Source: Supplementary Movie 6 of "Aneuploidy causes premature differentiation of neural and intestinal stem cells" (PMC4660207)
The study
The authors use mutant conditions that disturb mitosis to ask what an abnormal chromosome number does to stem cells in developing and adult fly tissues. Here they image neural stem cells (neuroblasts) in the central brain of explanted mid third-instar larval brains by spinning-disc microscopy.

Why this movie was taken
It is part of the description of mitosis in cells with extra centrosomes. The neuroblast is SakOE, bubR1*: the centriole kinase Sak (Plk4) is overexpressed, which causes centrosome amplification, and BubR1 is replaced by a KEN-box mutant reported to impair checkpoint activity without changing mitotic timing. Histone 2B-RFP (red) marks chromosomes; alpha-tubulin-GFP (green) marks the mitotic spindle. Large top panel: merge. Bottom left: histone-RFP in grey. Bottom right: tubulin-GFP in grey. Stacks in the study were taken every 30 or 60 s; the interval for this movie is not stated. A clock, apparently min:s, reads 26:00 in the last frame; none is visible in the first. No scale bar is visible.

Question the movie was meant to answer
How do the spindle and chromosomes behave when a neuroblast with extra centrosomes and this BubR1 mutant goes through mitosis?

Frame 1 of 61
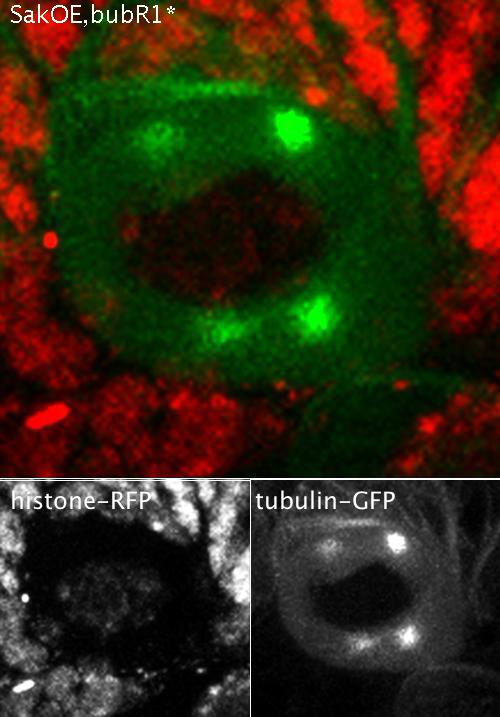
This large cell is a neuroblast, a stem cell of the larval brain, surrounded by smaller cells with bright, compact H2B-RFP nuclei, probably its progeny and other neurons or glia. A neuroblast normally enters mitosis with two centrosomes, builds a bipolar spindle and divides asymmetrically into a large renewed neuroblast and a small ganglion mother cell. The spindle assembly checkpoint, in which BubR1 helps restrain the APC/C, delays anaphase until kinetochores are properly attached. Here, Sak overexpression supplies extra centrosomes, which can create extra poles and faulty attachments, while the BubR1 KEN-box mutant should weaken the brake that gives the cell time to correct them. The experiment asks whether the poles cluster and the chromosomes still segregate accurately.

The neuroblast is in prophase or just before it: its nucleus still excludes tubulin-GFP, so the nuclear envelope is a working barrier and no spindle has formed. At least four microtubule-organizing centres already surround the nucleus, two on each of two opposite sides, twice the normal number. They differ in tubulin signal, probably because they nucleate microtubules unequally, though focal depth could contribute. H2B-RFP is faint and patchy in the nucleus, so the chromosomes are at most beginning to condense.

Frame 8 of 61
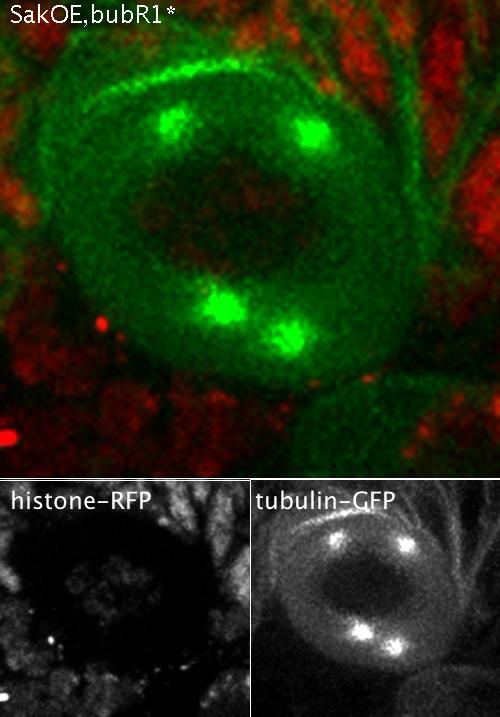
The neuroblast is moving through prophase and is now probably at nuclear envelope breakdown. The nuclear area, sharply free of tubulin-GFP until about the last frame, now has a hazier edge and some tubulin signal inside, as expected when the envelope becomes leaky and soluble tubulin enters. No spindle fibres are visible yet. H2B-RFP has gathered into coarser clumps, consistent with condensation; its overall dimming is shared by neighbouring nuclei, so it says nothing about the chromatin.

The two weaker centrosomes have gained tubulin, so all four are now strong asters. This fits mitotic maturation, in which recruited pericentriolar material nucleates more microtubules, and suggests that the extra centrosomes are functional. One pair first separated, then drew together before easing slightly apart, while the opposite pair stayed widely spaced. Motors or cortical pulling may be moving them, but the poles have not clustered. The cell has also become rounder, as cells commonly do on entering mitosis.

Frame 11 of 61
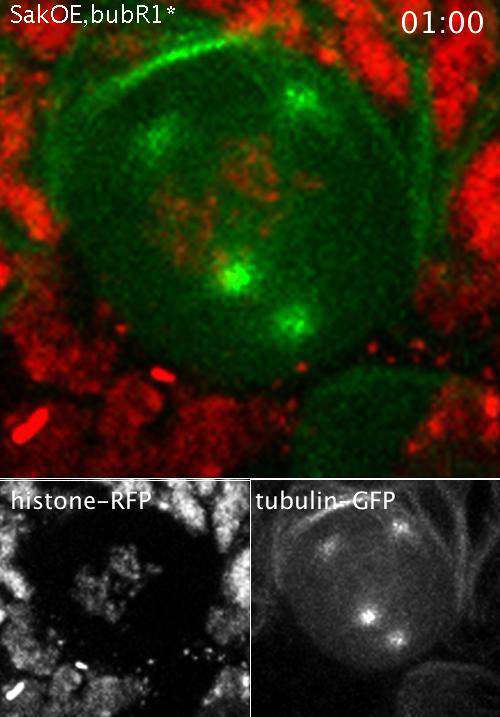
The neuroblast has lost its nuclear barrier and entered prometaphase. Tubulin-GFP filled the former nuclear space over about a minute, and the clock, which advances 30 s per frame, starts as this becomes obvious. The previous frame was therefore the onset of envelope permeabilization, with more complete mixing coming just after it. Cytoplasmic tubulin can now enter the chromosome area, and microtubules can probably reach kinetochores.

The chromosomes have resolved into coarse, thread-like clumps in two main groups with a small outlier, so condensation is advancing but nothing is aligned. The H2B-RFP brightening is shared by neighbouring nuclei and is not itself evidence of compaction.

One centrosome has moved inward to touch the chromatin, leaving its partner near the cortex, while the opposite pair remains widely separated. Microtubule capture of chromosomes could draw it in, but no clear fibres are visible. All four centrosomes remain unclustered, so the emerging spindle could start multipolar. Their fainter asters may partly reflect focus or signal scaling, because cytoplasmic tubulin also dims.

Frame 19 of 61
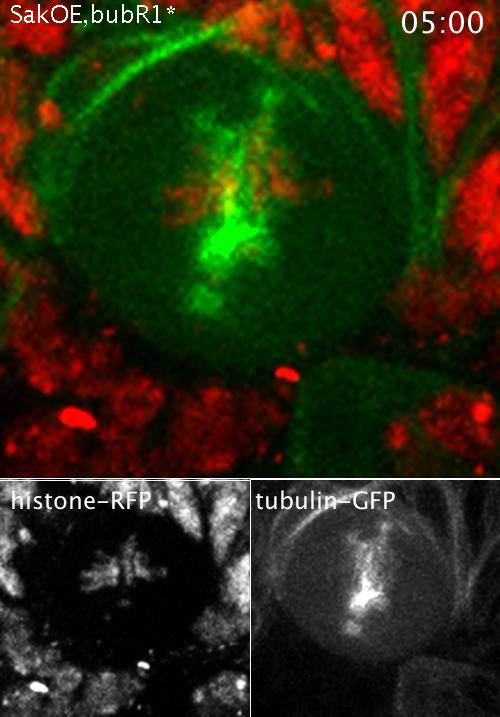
The neuroblast has built a spindle from its extra centrosomes in about four minutes, but clustering is incomplete. By 02:00 microtubules had entered the chromosome area, and by 03:30 a dense bundle ran through it. On one side the asters converged into a dominant pole, leaving a weaker one trailing toward the cortex; on the opposite side two arms remain splayed, so the spindle is roughly Y-shaped. Motors and crosslinkers that focus microtubule minus ends probably drive the convergence.

H2B-RFP now shows condensed chromosomes in a band across the spindle, with a branch pointing between the splayed arms. That suggests congression toward more than one pair of poles, as in a tripolar spindle, though some chromosomes may simply be unaligned. The sister chromatids have not visibly separated.

The earlier count of four centrosomes was probably low: extra foci resolved on the dominant side around 02:30–03:00, although splitting or focus could explain them.

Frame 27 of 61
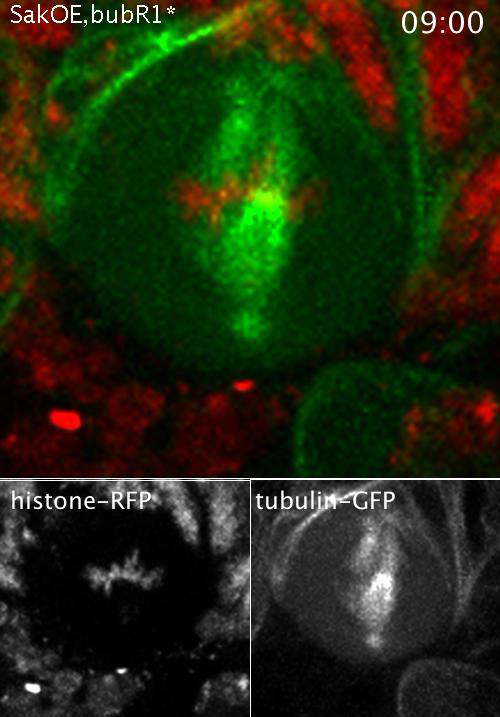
The neuroblast is turning its Y-shaped spindle into a nearly bipolar one and has gathered most chromosomes into a metaphase-like plate. By about 06:00 the splayed arms had swung almost parallel and H2B-RFP formed a band across the spindle, showing that partial pole alignment came with congression. A split persists: a chromatin branch still projects between the two arms, so some chromosomes probably remain unaligned or interact with both arms.

On the opposite side, the weak centrosome I described as trailing now caps the half-spindle, and the bright focus I called the dominant pole lies inside it, against the plate. It may be extra centrosomes trapped in the spindle, or dense microtubules they nucleated; it creeps closer to the plate by 09:00.

After 07:30 the plate becomes more ragged, but no chromatid masses have separated. Nine minutes after envelope breakdown is not itself late: bubR1-KEN1 neuroblasts with normal centrosomes take 9.3 ± 0.7 min to reach anaphase and wild-type ones 9.1 ± 0.6 min (PMC5155540). The unfinished feature is the ragged plate, so the spindle is still being rearranged at a time when such cells usually divide.

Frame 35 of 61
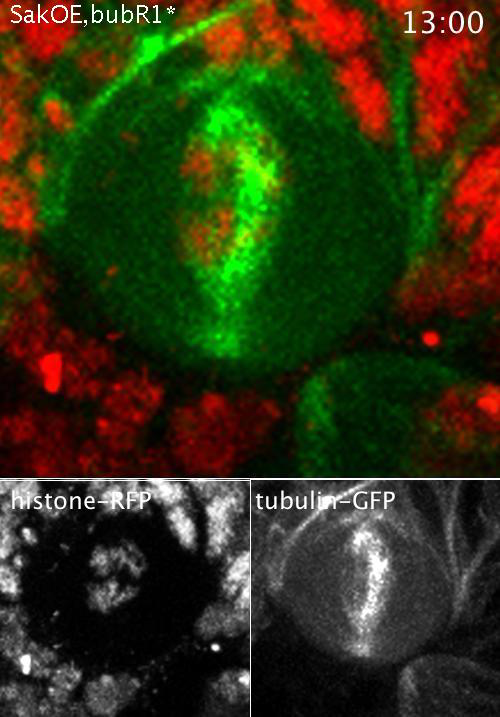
The neuroblast has entered anaphase about 12 minutes after envelope breakdown. Until 11:00 it held a ragged plate while the splayed arms closed into one broad half-spindle, so chromosomes waited as the poles became more nearly bipolar. At 11:30 the chromatin thickened; by 12:30 it had opened into a ring, and by 13:00 two masses lay apart along the spindle axis. This fits APC/C activation and separase cutting cohesin. The timing is about three minutes longer than the mean reported for bubR1-KEN1 neuroblasts, whose checkpoint is defective (PMC5155540), and wild-type and SakOE cells filmed for this study separate chromatids at about 7–8 min. The disordered spindle probably prolonged mitosis, through residual checkpoint activity or another route; one cell cannot say which, or whether every kinetochore was attached.

Segregation is lopsided. The masses part cleanly on one side, but chromatin still joins them on the other, beside a dense, bowed microtubule bundle. Lagging chromatids, perhaps with merotelic attachments left from the multipolar stage, could explain this, though trailing arms this early could too. The inner bright focus has merged into this bundle, whose densest part has moved from inside one half-spindle up through the plate to the gap between the masses. Both poles now lie closer to the cortex, suggesting that spindle elongation has begun.

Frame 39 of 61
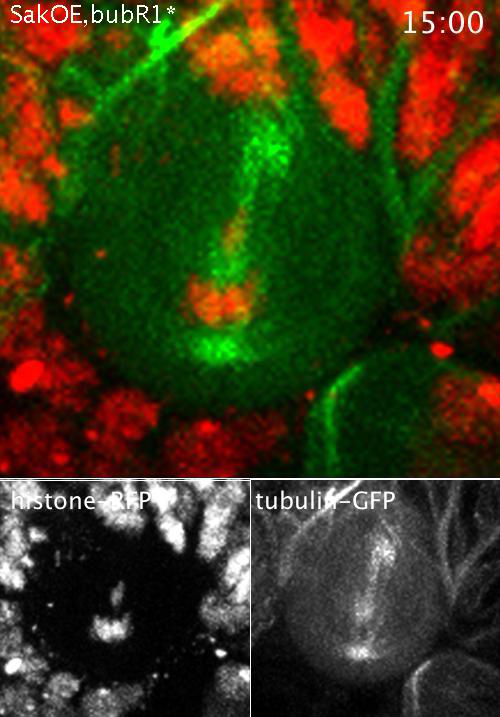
The neuroblast has progressed through anaphase and left chromatin behind in the spindle midzone. The two main chromatid masses separated fastest from 13:00 to 14:00, then more slowly as they neared opposite ends of the cell. One now sits just inside its tubulin-rich pole; the other has become hard to tell from the neighbouring nuclei at the cortex. The cell has also lengthened along the spindle axis, but no cleavage furrow is clear.

Strands trailed behind one mass, and by 15:00 an elongated H2B-RFP fragment lies apart from it within the remaining microtubule bundle. Its persistence favours lagging chromatin over ordinary trailing arms. Merotelic attachment is likely, though an acentric fragment is possible.

The densest tubulin has moved on again and now sits just behind the chromatids heading for the cortex, on the far side of the midzone from the mass that trails the laggard. It lies on the midzone side of those chromatids, so it is not the pole they moved to. It may be overlapping microtubules of the central spindle gathering toward one end, or extra centrosomes carried along by the bundle; because it shifted so far from where the metaphase focus sat, the two need not be the same structure. The thinning, dimmer bundle fits spindle remodelling in late anaphase.

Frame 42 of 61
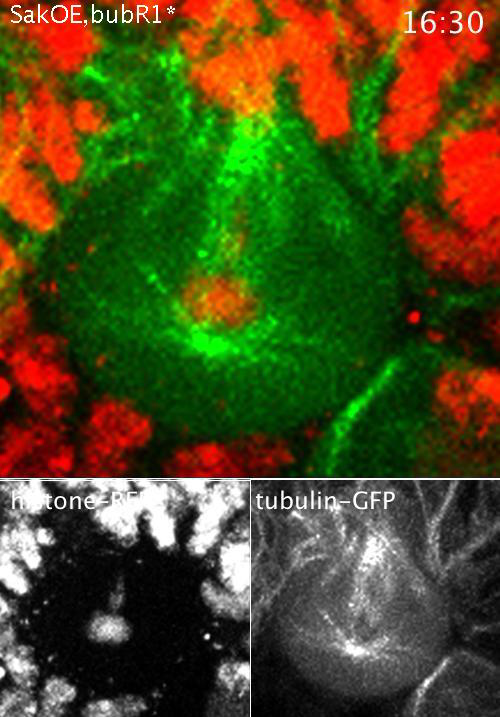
The neuroblast is passing from late anaphase into telophase, remodelling its microtubules and probably starting an asymmetric cleavage. The chromatin mass inside the larger part of the cell barely moves but becomes rounder and smoother, consistent with chromosomes compacting together before a nucleus reforms; no envelope is marked here. Tubulin-GFP beside it spreads from a compact pole at 15:00 into a broad array by 16:30, with fibres running around the mass and into the cytoplasm. Falling Cdk1 activity probably permits this astral growth.

At the opposite end, the flanks now slope inward toward the densest tubulin, with the other chromatid mass probably beyond it. This suggests early furrowing that would cut off a small daughter. The bright inner focus may therefore contain compacting central-spindle microtubules, rather than only trapped centrosomes.

The laggard persists as a fainter, drawn-out strand just above the larger cell's chromatin, on the neuroblast side of the presumed furrow. It could still rejoin that mass or form a micronucleus.

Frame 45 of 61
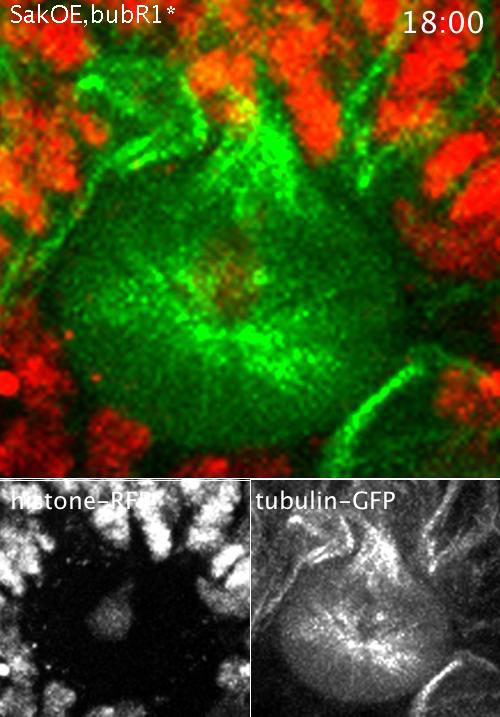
The neuroblast is in telophase, reforming its nucleus and taking apart the rest of its spindle. Its chromatin mass swells, rounds and dims from 16:30 to 18:00 while neighbouring nuclei stay bright, so the change is more than signal flicker and fits decondensation, though focus could add to it. An envelope is probably reassembling, but tubulin-GFP is not yet clearly excluded.

The laggard first looked nearly separate, then became a tail on this mass by 17:30 and a short point by 18:00. It is probably being drawn into the main nucleus, which now makes a micronucleus less likely. Rejoining does not show that it went to the correct daughter, so aneuploidy remains possible.

The polar microtubules spread into a broad, interphase-like array curving around the nucleus, while the midzone bundle fades. Its remaining fibres fan out from a narrow apex at the presumed furrow, as expected if cleavage is pinching the central spindle. The small daughter remains indistinct, so abscission cannot be judged.

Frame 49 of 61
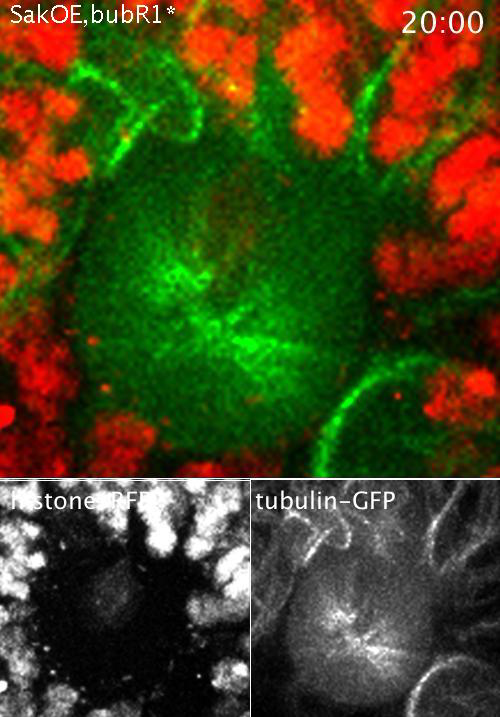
The neuroblast is finishing telophase, with its central spindle apparently pinched into a midbody-like remnant while the nucleus re-forms. The midzone microtubules collapse from a broad fan at 18:00 to a compact knot by 19:30, as the adjoining neuroblast border rounds off. A constricting cytokinetic ring would do this. By 20:00 the knot is largely gone, through disassembly or movement out of focus, so abscission remains unproven. This compaction strengthens the central-spindle reading of the dense tubulin near the furrow.

The chromatin swells into a dim oval and shifts by roughly a quarter of a cell diameter toward the division site, consistent with decondensation and nuclear growth. The laggard is still being taken in: a tail points at the division site at 18:30–19:00 and survives as a pointed corner of the nucleus at 20:00. No separate micronucleus is visible, supporting its incorporation, which has precedent: late-segregating acentric fragments in fly neuroblasts are usually taken back into daughter nuclei (PMC7886193). Tubulin-GFP exclusion is still too weak to confirm a sealed envelope.

The remaining microtubules gather into at least two patches on the nuclear side away from the daughter. The wild-type neuroblast filmed for this study also spreads its polar microtubules broadly after anaphase, but as one continuous band. The separate patches here may therefore mark several inherited, active centrosomes, but no centriole marker confirms this.

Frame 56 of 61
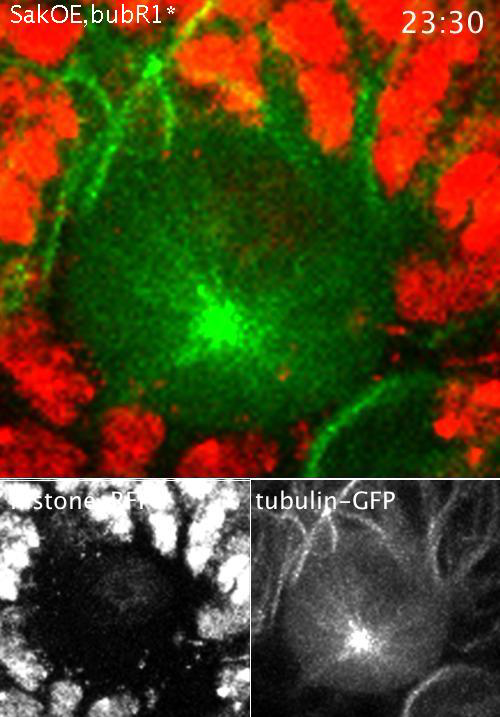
The neuroblast has entered or is entering interphase, and its separate microtubule-organizing patches come together in one dominant aster. Two tubulin-rich patches, about a quarter of a cell diameter apart, are distinct until about 21:30, become joined as a bar by 22:00, and shorten into a compact focus with radiating fibres by 23:00. This gradual convergence argues against one patch simply leaving focus.

Much of this is normal mitotic exit: the wild-type neuroblast of this study also shortens a broad polar band into one aster, within about eight minutes of anaphase, against about eleven here. What differs is that two discrete patches had to merge. If several centrosomes are present they have probably been gathered, perhaps through dynein or microtubule crosslinkers, but this is not inevitable, because the SakOE neuroblast filmed for this study keeps several separate foci long after division. In normal neuroblasts, one centrosome stays active through interphase opposite the last daughter, and this aster lies on the matching side. Its centriole number cannot be read from tubulin.

The nucleus expands into a broader, fainter H2B-RFP area away from the aster, consistent with continuing decondensation and import. Tubulin-GFP is somewhat lower there, weakly supporting a restored envelope. The pointed corner left by the laggard is gone by about 20:30. No separate micronucleus is visible, but chromosome number and the small daughter's fate remain unresolved.

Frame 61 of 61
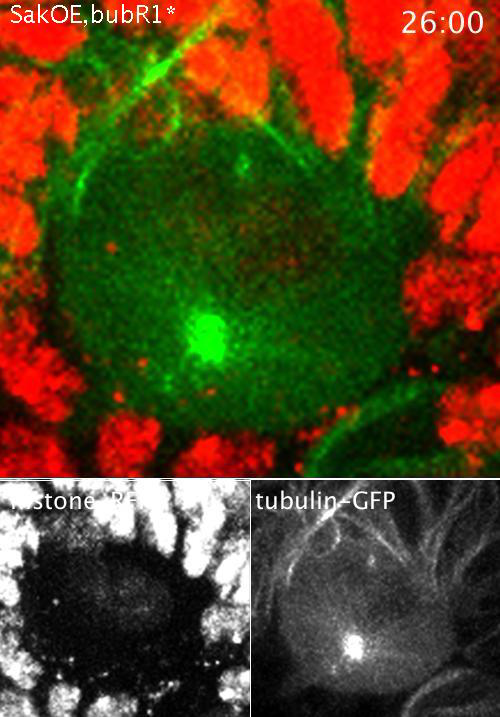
The neuroblast has settled into interphase with one dominant microtubule-organizing centre, and no new division starts before the movie ends. The aster stays a single focus, so whatever centrosomes it contains remain together. By 25:00 it is more compact: its core stands out more strongly from the cytoplasm while its outer rays weaken only slightly. That fits consolidation of one apical organizing centre rather than loss of nucleation, and focal depth could contribute. A persistent single aster is also what the wild-type neuroblast of this study shows. The H2B-RFP area remains broad and faint, with somewhat lower tubulin-GFP, as expected for a decondensed, enclosed nucleus.

A small tubulin focus emerges on the daughter-facing side by about 25:00 and persists to 26:00. It may be an extra centrosome outside the cluster with weak activity, or a midbody remnant. In normal neuroblasts, the mother centriole sheds its microtubule-organizing activity and moves away from the active one in early interphase (PMC7433902), so a separate centriole would not be surprising.

Overall, the extra poles largely clustered, giving a late, nearly bipolar but error-prone division with lagging chromatin. No micronucleus is visible, but aneuploidy cannot be determined without counting chromosomes.

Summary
A Drosophila neuroblast renews itself by building a bipolar spindle and dividing asymmetrically. This one carries extra centrosomes: at least four tubulin-GFP asters surround its intact nucleus before the clock starts. The envelope becomes permeable around 00:00–01:00, and by 05:00 the microtubules form a roughly Y-shaped spindle around condensed, partly aligned chromosomes. The splayed arms swing together by about 06:00 and close further by 11:00, probably through motors and crosslinkers that focus poles, while the plate stays ragged. Chromatids begin separating at about 12:00–12:30. By 15:00 an H2B-RFP laggard remains in the midzone; it joins the chromatin of the larger cell as a tail around 17:00 and appears absorbed by about 20:30. The central spindle compacts by 19:30, consistent with cytokinesis, while the retained nucleus decondenses. Two microtubule-organizing patches then merge into one aster by 23:00, which persists to 26:00. The small daughter is never clearly resolved.

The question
The movie answers the question partly. In this neuroblast, extra centrosomes first produce a multipolar-like spindle (frames 1 and 19), which becomes nearly bipolar before anaphase (frames 27–35). Clustering does not guarantee clean segregation: chromatin lags in the midzone (frames 35–42), then seems to rejoin the retained nucleus, with no micronucleus visible (frames 45–61). Anaphase comes about 12 minutes after envelope breakdown. That is later than the 7–8 min in the wild-type, SakOE and SakOE,mad2 cells filmed for this study, and than the 9.3 ± 0.7 min reported for bubR1-KEN1 neuroblasts (PMC5155540), so the BubR1 mutant did not hurry this cell into anaphase. The movie cannot show whether anaphase began with faulty attachments, because there is no kinetochore marker or checkpoint readout. Nor does it establish aneuploidy or how often this outcome occurs.

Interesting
First, the laggard apparently rejoins the main nucleus rather than forming a micronucleus (15:00–20:30). Late incorporation could hide a missegregation event. I am moderately confident of the rejoining, because a tail connects it to the nucleus and shortens over several minutes, but loss of focus is possible. Acentric fragments in fly neuroblasts usually rejoin nuclei too (PMC7886193). Full-depth imaging with centromere and envelope markers, then chromosome-specific FISH on both daughters, would test this and distinguish a whole chromatid from an acentric fragment.

Second, anaphase is late although the mutant's checkpoint is reported defective. Residual checkpoint signalling could be responsible, or some slower step unrelated to the checkpoint; one cell gives low confidence. Timing many SakOE, bubR1 and double-mutant cells, with and without Mad2 or Mps1 activity and with a cyclin B reporter, would discriminate.

Third, dense tubulin sits inside one half-spindle against the plate (05:00–09:00), then shifts through it and ends near the furrow (12:00–16:30). It may be trapped centrosomes that promote merotelic attachments, or bundled microtubules that give way to the central spindle. I have low confidence in either. After division, two patches merge into one aster (20:00–23:00). The wild-type array also condenses into one aster, so only the two separate patches hint at extra centrosomes. Centriole and kinetochore markers, such as Asl and Spc25, followed through the next division would resolve both.

